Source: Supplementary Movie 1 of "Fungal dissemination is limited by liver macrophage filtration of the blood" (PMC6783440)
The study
The authors inject fungal cells into the bloodstream of mice and use intravital microscopy of the exposed liver in living, anaesthetised animals to study what happens to the fungi there, and what part liver-resident macrophages (Kupffer cells), complement and several receptors play.

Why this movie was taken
It is part of the basic description of the yeast in the normal liver. The frames are labelled "WT mice" (wild type). The mouse received GFP-expressing Cryptococcus neoformans strain H99 through the tail vein (100 million yeast cells in these experiments), and recording began immediately after injection. Green is GFP in the yeast; no label for vessels or Kupffer cells is mentioned for this movie. Single panel, one superficial field of view (up to about 40 µm deep), 20× objective. The printed clock runs from 0 to about 7 min, with 340 frames, so about 1.2 s per frame. Scale bar 20 µm.

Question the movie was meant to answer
How do yeast cells carried in the blood behave in the liver in the first minutes after injection?

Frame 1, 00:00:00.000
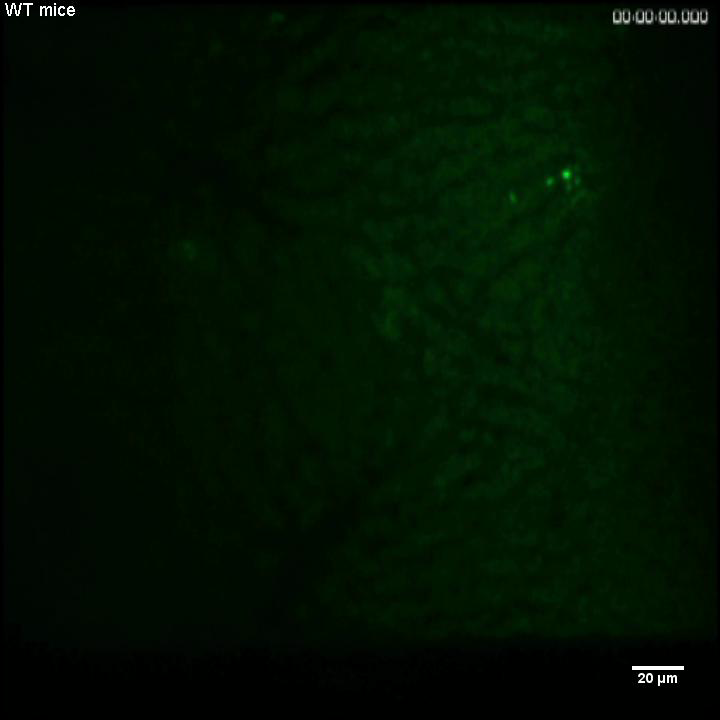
The liver filters blood through sinusoids, narrow capillaries that run between plates of hepatocytes, carrying portal and arterial blood toward central veins. Kupffer cells sit in the lumen with their surfaces exposed to passing particles. In other work on blood-borne bacteria, these macrophages capture microbes within minutes, often aided by complement. Cryptococcus adds a difficulty: its polysaccharide capsule resists phagocytosis, and its cells, several micrometres across, are close to the sinusoid's own width (mean about 4.3-4.5 µm in one mouse study, PMC3932198). The experiment asks whether yeast arriving in the blood stream through, slow down or stop, and how fast.

At the start, no sharply focused yeast is present. The hepatocyte plates show only as faint background, probably autofluorescence, and the darker channels between them are probably sinusoids, gathering at two dark convergences as they would around lobular vessels. A short, loose row of small bright spots lies off to one side. Those measured are only about 2.6 µm across, small for a focused Cryptococcus cell, so they may be autofluorescent granules, or part of the image of yeast lying out of focus. A single frame cannot separate these. Kupffer cells and endothelium are unlabelled, so any arrest seen later will not by itself distinguish macrophage capture from wall adhesion or mechanical trapping.

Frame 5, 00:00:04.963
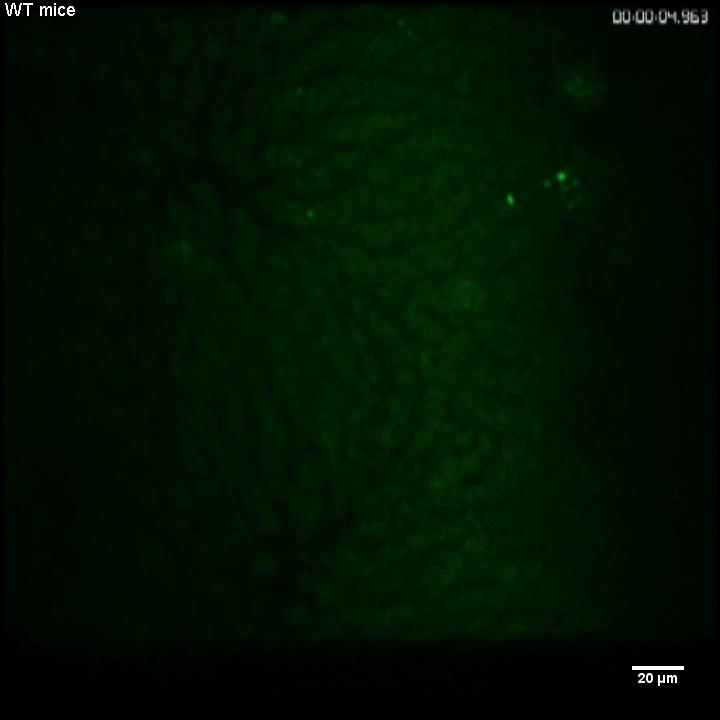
The blood may already be carrying yeast through the deeper tissue, but none is yet seen in focus. A diffuse, speckled patch changes place from frame to frame during the first 2.5 s, shifting tens of micrometres and then only a few, toward one of the dark convergences, and is gone by 3.7 s. The tissue itself shifts only about 1 µm over these frames, so a defocused yeast travelling below the focal plane is more likely than tissue coming into focus, though the patch is too blurred to be sure.

The row of small spots does not stream. Over five seconds the spots keep their spacing and move only slightly together, as the tissue itself does. They are either fixed granules of the tissue or yeast already held before recording began; their small size leaves granules likely for at least some of them, so they are not evidence of arrest.

A further small spot appears beside a dark, probably vascular, channel and stays for the last two frames. It is as small as the others, and the focal plane is shifting slightly, so it could equally have been there already.

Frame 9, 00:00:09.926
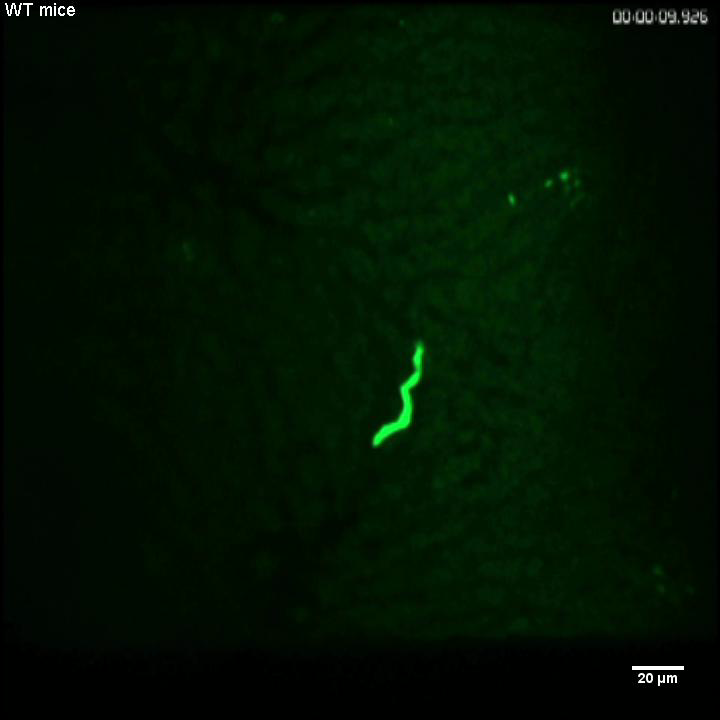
A yeast is now travelling in the blood: a bright, winding trace about 45-50 µm long appears between two frames, far too fast for a growing filament. It is most likely one yeast, or a few in file, blurred along a sinusoid during the exposure, since it bends like a capillary and is about one yeast wide. That path within at most 1.2 s implies roughly 40 µm/s or more. A faint smear just beyond one end a frame earlier hints at travel from there toward the nearer dark, probably vascular, convergence, but the direction is unproven.

The trace also gives a standard for yeast brightness. Although smeared by motion, it far outshines the stationary row, which fits autofluorescent granules or out-of-focus yeast better than yeast arrested in focus. The small spot beside the dark channel has faded, so it does not support stable arrest. Faint new spots near the field's edge remain ambiguous. No arrest has yet been caught as it happened.

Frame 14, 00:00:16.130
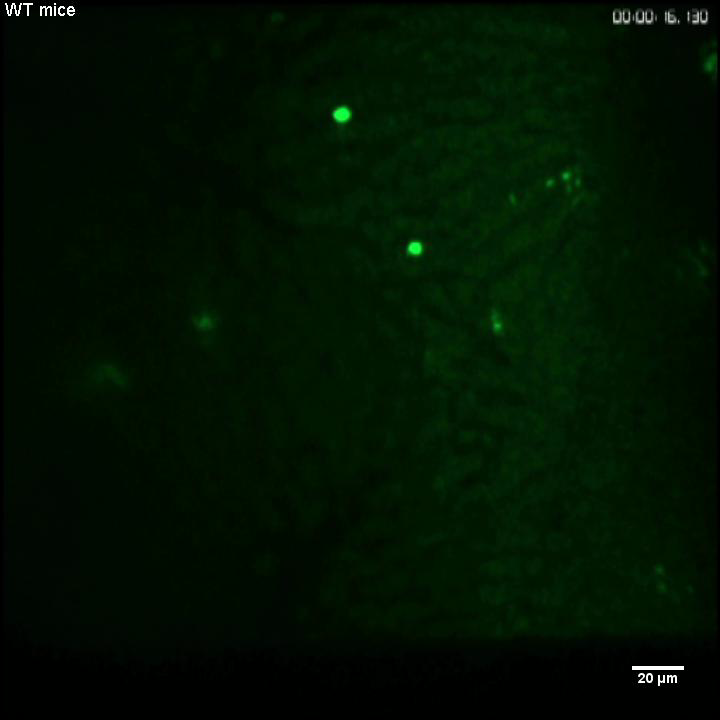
Yeast behave in two ways here: some pass through the sinusoids and others stop. The travelling yeast takes up where its last trace ended, covers about another 50 µm into the nearer dark convergence and disappears there, which makes that vessel a draining one, probably a central venule. Its trace thins and dims downstream, so it probably speeds up or leaves focus.

The other yeast come out of the second dark convergence and move away from it, so that one is probably a portal inlet feeding this patch of sinusoids. One of them gives the first arrest seen as it happens: it pauses, moves roughly 28 µm in about a second, then stays at the endpoint as a compact, cell-sized spot through the last two frames. Stopping this abruptly, without visible rolling, fits a tight squeeze in the lumen, but rapid Kupffer-cell binding would look similar. The earlier pause shows that a stop can be temporary, so this one may not last.

Another yeast, trailing a faint track back toward the inlet, has moved about 9 µm into view and now appears unsmeared, so it is slow or stopped. Dimmer new spots are probably yeast out of focus.

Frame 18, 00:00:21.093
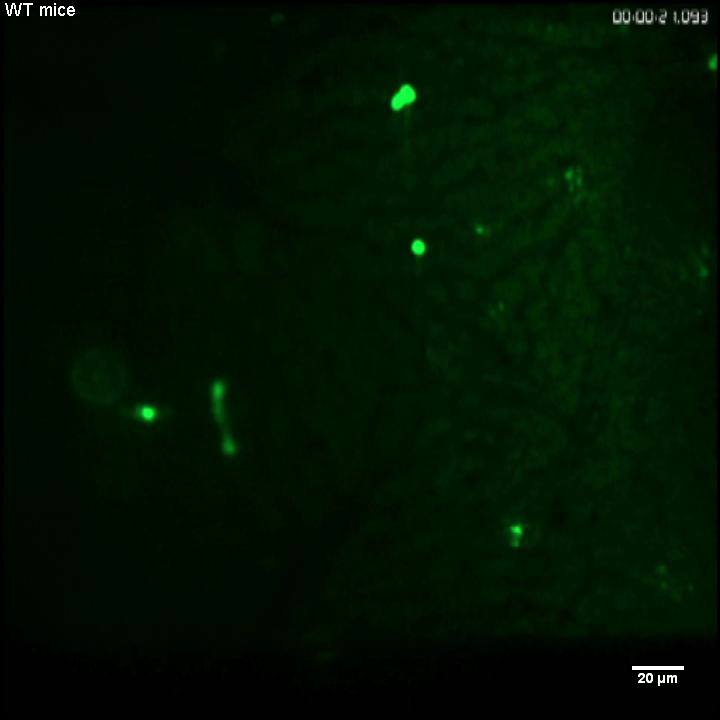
Most yeast here are being held back in steps, pausing and then being pushed on by the blood. One of the two brightest creeps about 5 µm in 4 s, then slips roughly 21 µm onward and shortens to a compact, two-lobed shape, perhaps a budding pair or one yeast shifting during exposure. A second yeast jumps about 16 µm, waits 2-3 s, then moves about 30 µm further. A neighbour advances steadily at only 2-6 µm/s, far slower than the freely carried yeast.

This stop-and-go fits rigid, walled cells wedging in narrow sinusoids until pressure frees them, though weak bonds to endothelium or Kupffer cells that break under flow could look similar. Firm capture is not yet evident in these three.

The other bright yeast holds position within about 1.5 µm, so its arrest has lasted at least 5 s. A dimmer pair of spots appears elsewhere and stays for 2-3 s, possibly another arrest whose arrival was missed. The faint ring is probably a defocused yeast.

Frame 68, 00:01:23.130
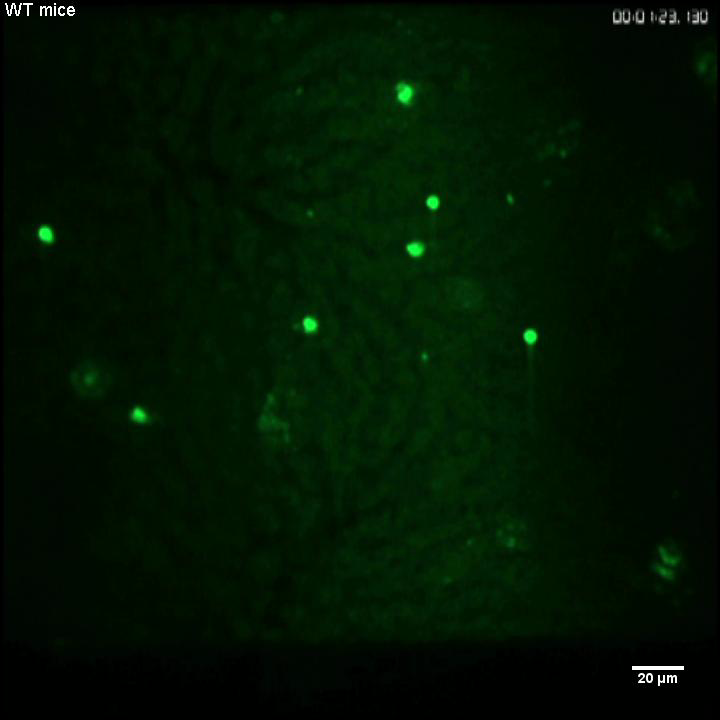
Arrest is now outlasting release, so yeast are accumulating one by one in separate sinusoids. The yeast caught stopping earlier has held its site for over a minute, and the two-lobed one that had been slipping onward has stayed fixed and compact since about 22 s. Three more bright yeast stop at about 26, 50 and 61 s. A fourth streams from the inlet convergence at about 76 s and settles by 78 s. They then hold apart from small shifts shared with the tissue; the straight tails all point the same way and are probably detector lag, not movement.

Blood can still dislodge yeast. One held for about 50 s at the end of its earlier stepwise path stretches out and leaves between 73 and 76 s. It is not the yeast that settles at 78 s, whose track leads back to the inlet. A blurred cluster in the first row of spots also vanishes at about 51 s and a similar one appears roughly 13 µm away, so part of that row was probably a deeper yeast that slipped, while its small neighbours stayed put.

Another yeast leaves the inlet, passes a held one and goes on between 34 and 40 s, so perfusion continues. Solitary, abrupt and sometimes reversible stops fit wedging, but unlabelled Kupffer cells could be anchoring the stable ones. No engulfment is visible.

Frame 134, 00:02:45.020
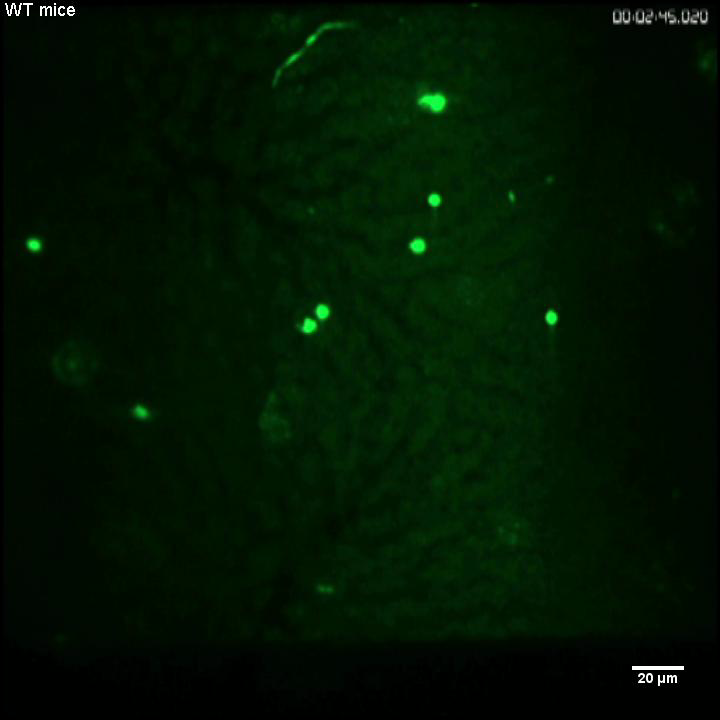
Retention now dominates, but it is still reversible: eight bright yeast are held, one more than 82 s earlier. The newcomer streams out of the inlet convergence at about 139 s and stops at 141 s beside a yeast held since 78 s. It waits, then slides about 8 µm between 144 and 149 s and stays put for 16 s, about 7 µm from its neighbour. Arrest can therefore place two yeast at nearly one site, perhaps at one narrowing or one unlabelled Kupffer cell, though they could lie in adjacent sinusoids.

Blood also moves yeast that had lodged. At about 105 s one held for some 80 s jumps about 9 µm within one or two frames and stops again. Another, held since 22 s, changes outline from about 154 s and shifts roughly 10 µm, most of it in the last few seconds. A third has drifted about 7 µm. Yielding like this fits squeezed cells working loose, although weakening adhesion would look similar.

Others pass freely. One crosses from the inlet to the draining convergence between 88 and 91 s, leaving a trace of about 52 µm in one frame (roughly 40 µm/s or more). A second follows part of the way at 93 s, and a fresh 40 µm trace now leaves the inlet. No engulfment is evident.

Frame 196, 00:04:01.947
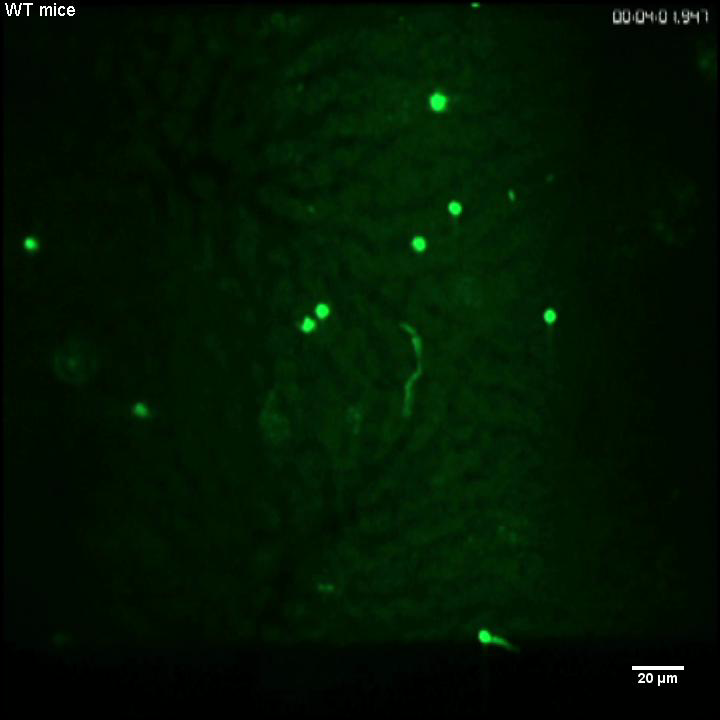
The liver is keeping nearly all of the yeast it has stopped, even though blood still carries others past them. All eight bright yeast from 77 s ago remain. The one caught two-lobed was recorded in mid-slip: it moves on a few micrometres by 166 s and has since been compact and fixed, so the lobe was movement and not the shape of a squeezed cell. A second yeast slips roughly 8 µm at about 205 s and lodges again at once instead of washing out; the other six stay within about 1-2 µm of their sites.

An arrest at depth can fail too. A blurred yeast that arrives near the field's edge at about 191 s stays for over 30 s and then disappears by 230 s with no matching change in its surroundings, so it was probably released.

Perfusion persists. One yeast leaves the inlet convergence at about 236 s, passes close to a held yeast and is gone within 2-3 s; another now leaves a trace of about 37 µm between inlet and outlet. At another edge, a newcomer absent 1 s ago shows a compact body with a 13 µm trail, probably just slowing or stopping. Stable holding fits either wedging or unlabelled Kupffer cells; engulfment is not visible.

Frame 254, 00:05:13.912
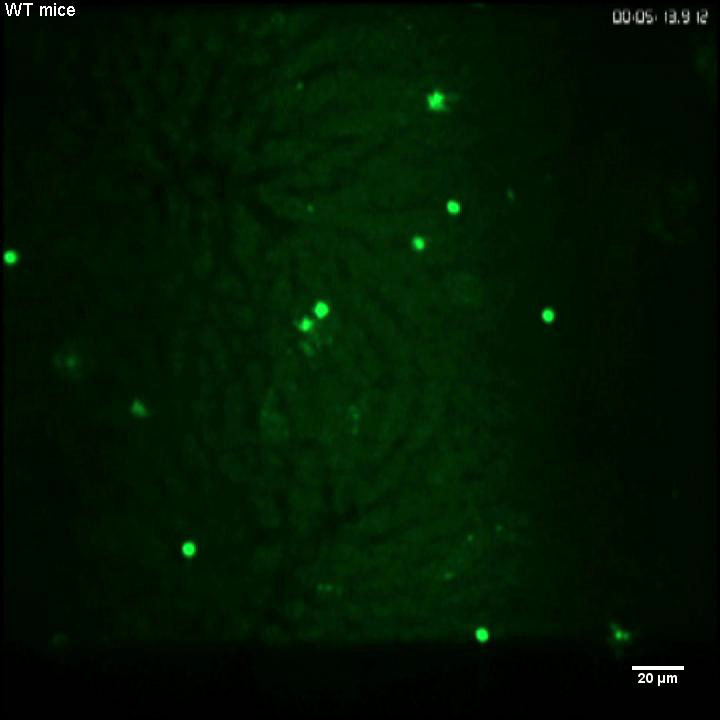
The liver is still adding yeast without letting go of any bright one it already holds. All eight held 72 s ago remain, and the edge newcomer has lost its trail and settled, so it did arrest. A tenth yeast was caught arriving: at about 298 s it streams past a held yeast, leaving a trace of about 30 µm, and by 300 s it stops about 55 µm further on and then holds. The yeast it passed did not move, so that one either leaves room for flow or lies in a neighbouring sinusoid.

At about 257 s a trace runs past the close pair, and a bright trace then runs on toward the draining convergence within 2 s without shifting either member. A blurred patch is left at the pair from that moment and persists, so a further yeast probably stopped there below focus.

Seven of the original eight stay within about 1 µm of their sites; the other has shifted about 9 µm, most of it as a stepwise creep of roughly 0.3 µm/s between about 290 and 310 s. That is far slower than the earlier slips and could be gradual squeezing, or slow carriage by an unlabelled cell. Another dim patch at the field's edge is probably also a deeper yeast. The newly star-shaped outlines follow a focus change and do not show engulfment.

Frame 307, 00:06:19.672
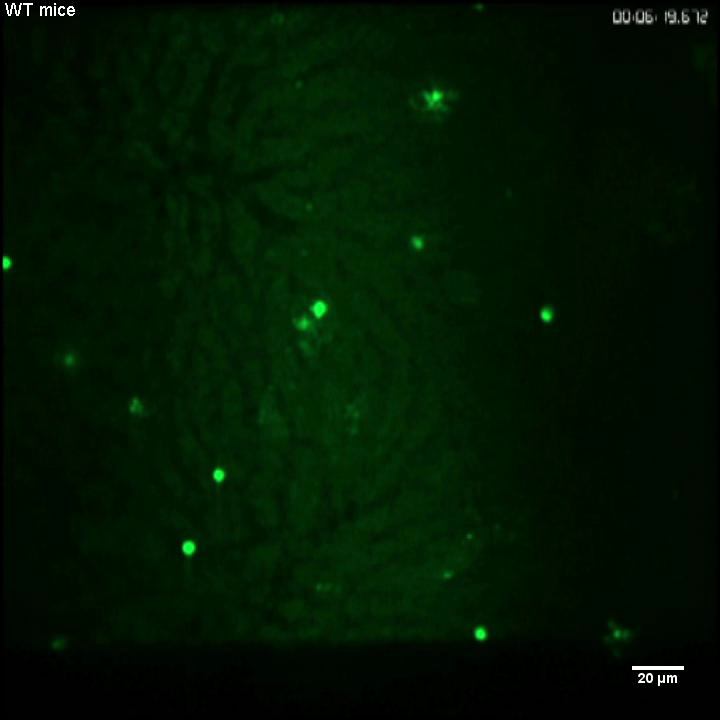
Capture and release balance over this interval, so the liver still holds ten bright yeast, but not the same ten. The newcomer is caught arriving in steps: it streams away from the inlet side at about 336-339 s, slows to a near stop at 340 s, moves on and settles at about 342 s, roughly 30 µm from a yeast held since 300 s. It then keeps its site. As it arrives, another yeast leaves a trace of about 53 µm in one frame alongside a held yeast without moving it, so blood still flows beside arrested yeast.

Blood then dislodges a yeast that had sat at this site for over two and a half minutes, after an earlier slip. It stretches at 363.5 s, becomes a 20 µm streak at 365 s and a fainter streak continuing the same line at 366 s, away from the inlet. Successive positions join up, so this is very probably the same yeast escaping, and its dimming probably means it leaves focus. Its neighbour stays bright, so the departure is real and precedes the focus change that later dims nearby yeast.

The other nine stay near their sites, the edge yeast having moved about 3 µm. Retention is thus strong but still reversible after six minutes, and no engulfment is visible.

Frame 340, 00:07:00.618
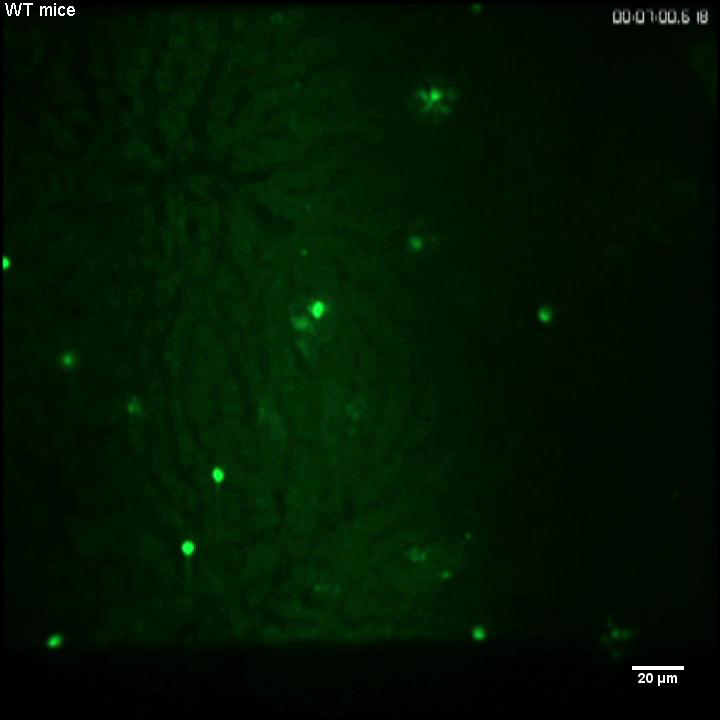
The liver holds its trapped yeast through the last 41 s: all ten stay within about 1-2 µm of their sites, and none is seen leaving. Several dim, but in step with the focus drifting, while others brighten, so this is not evidence of killing or loss of GFP. A dim patch at the field's edge sharpens into a compact yeast without moving more than about 2 µm, which supports the earlier reading that such patches are yeast arrested at other depths; the count of ten is therefore a minimum.

One further arrest is likely: a diffuse patch appears between 408 and 409.5 s near the small fixed spots and stays in place for 11 s. It was absent at a similar focus 10 s earlier, so a yeast probably stopped abruptly below focus.

Over seven minutes, blood-borne yeast mostly stop abruptly and singly, and sometimes slip or break free. Abrupt stops without rolling are what mechanical trapping looks like in other work, where Cryptococcus and beads of similar size lodge alike in brain capillaries (PMC4969284), but rapid binding by Kupffer cells would give the same picture. With those cells unlabelled, the movie cannot choose between them, and it shows no engulfment.

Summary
The liver sinusoids carried yeast in the blood, stopped many of them and kept most of those, though not always at the first site. At 0 s no focused yeast was present; of the small early spots, two stayed fixed and are probably tissue granules, while a blurred cluster shifted at about 51 s and was probably a deeper yeast. Yeast were streaming by about 10 s, and the first arrest was recorded by 16 s. Several yeast paused, slipped and paused again before lodging. About seven bright yeast were held at 83 s, eight at 165 s and ten from 314 s to the end. Others still passed rapidly, at roughly 40 µm/s or more, so nearby vessels stayed perfused.

Holding was strong but reversible. Bright yeast slipped and relodged at about 105, 165 and 205 s. One left at 73-76 s after about 50 s, and the yeast that had slipped at 205 s escaped at 363-366 s after more than two and a half minutes at its second site. Late dimming accompanied focus changes, so it is not evidence of killing.

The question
Largely answered for behaviour, not for mechanism. Yeast are carried rapidly, then stop abruptly, mostly singly; many hold for minutes, while some slip or detach. The fraction captured cannot be measured, because passing yeast are undersampled at 1.2 s per frame and focus varies. Sudden stops and slips fit squeezing in narrow sinusoids, but Kupffer-cell or endothelial binding could produce them too. In the same study's companion movie (one field each), I counted 14 held spots near 6 min in the control and two or fewer after Kupffer-cell depletion, and a commentary on the study credits Kupffer cells with filtering yeast through complement C3 and CRIg (PMC7960509). This movie alone cannot show that: macrophages are unlabelled, no engulfment is visible, and one field represents one animal.

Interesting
1. Yeast flow has a consistent direction between two dark convergences. Yeast repeatedly leave one (at about 14, 35, 58, 76, 139, 164 and 236 s) and enter or head for the other (at about 11, 90, 243 and 258 s). The first is probably a portal inlet and the second a central venule, so many arrests seen here lie between inlet and outlet, several close to the inlet. Confident of the direction, fairly sure of the vessels. Test: label plasma and zonal markers and map arrest against distance from the inlet.

2. Three yeast that slipped lodged again about 8-12 µm further on instead of washing out, and one of these later escaped. Successive narrowings or repeated adhesion could retain them. Confident of the movements, unsure of the cause. Test: label Kupffer cells and endothelium, deplete Kupffer cells, and compare yeast with inert beads of matched size.

3. Held yeast and the background tissue shift and change focus together about every 21 s. This is probably tissue motion, perhaps breathing undersampled by the camera; a slow vascular rhythm is less likely. Confident of the rhythm, unsure of its source. Test: image faster while recording breathing, plasma flow and vessel diameter, and ask whether slips follow the cycle.

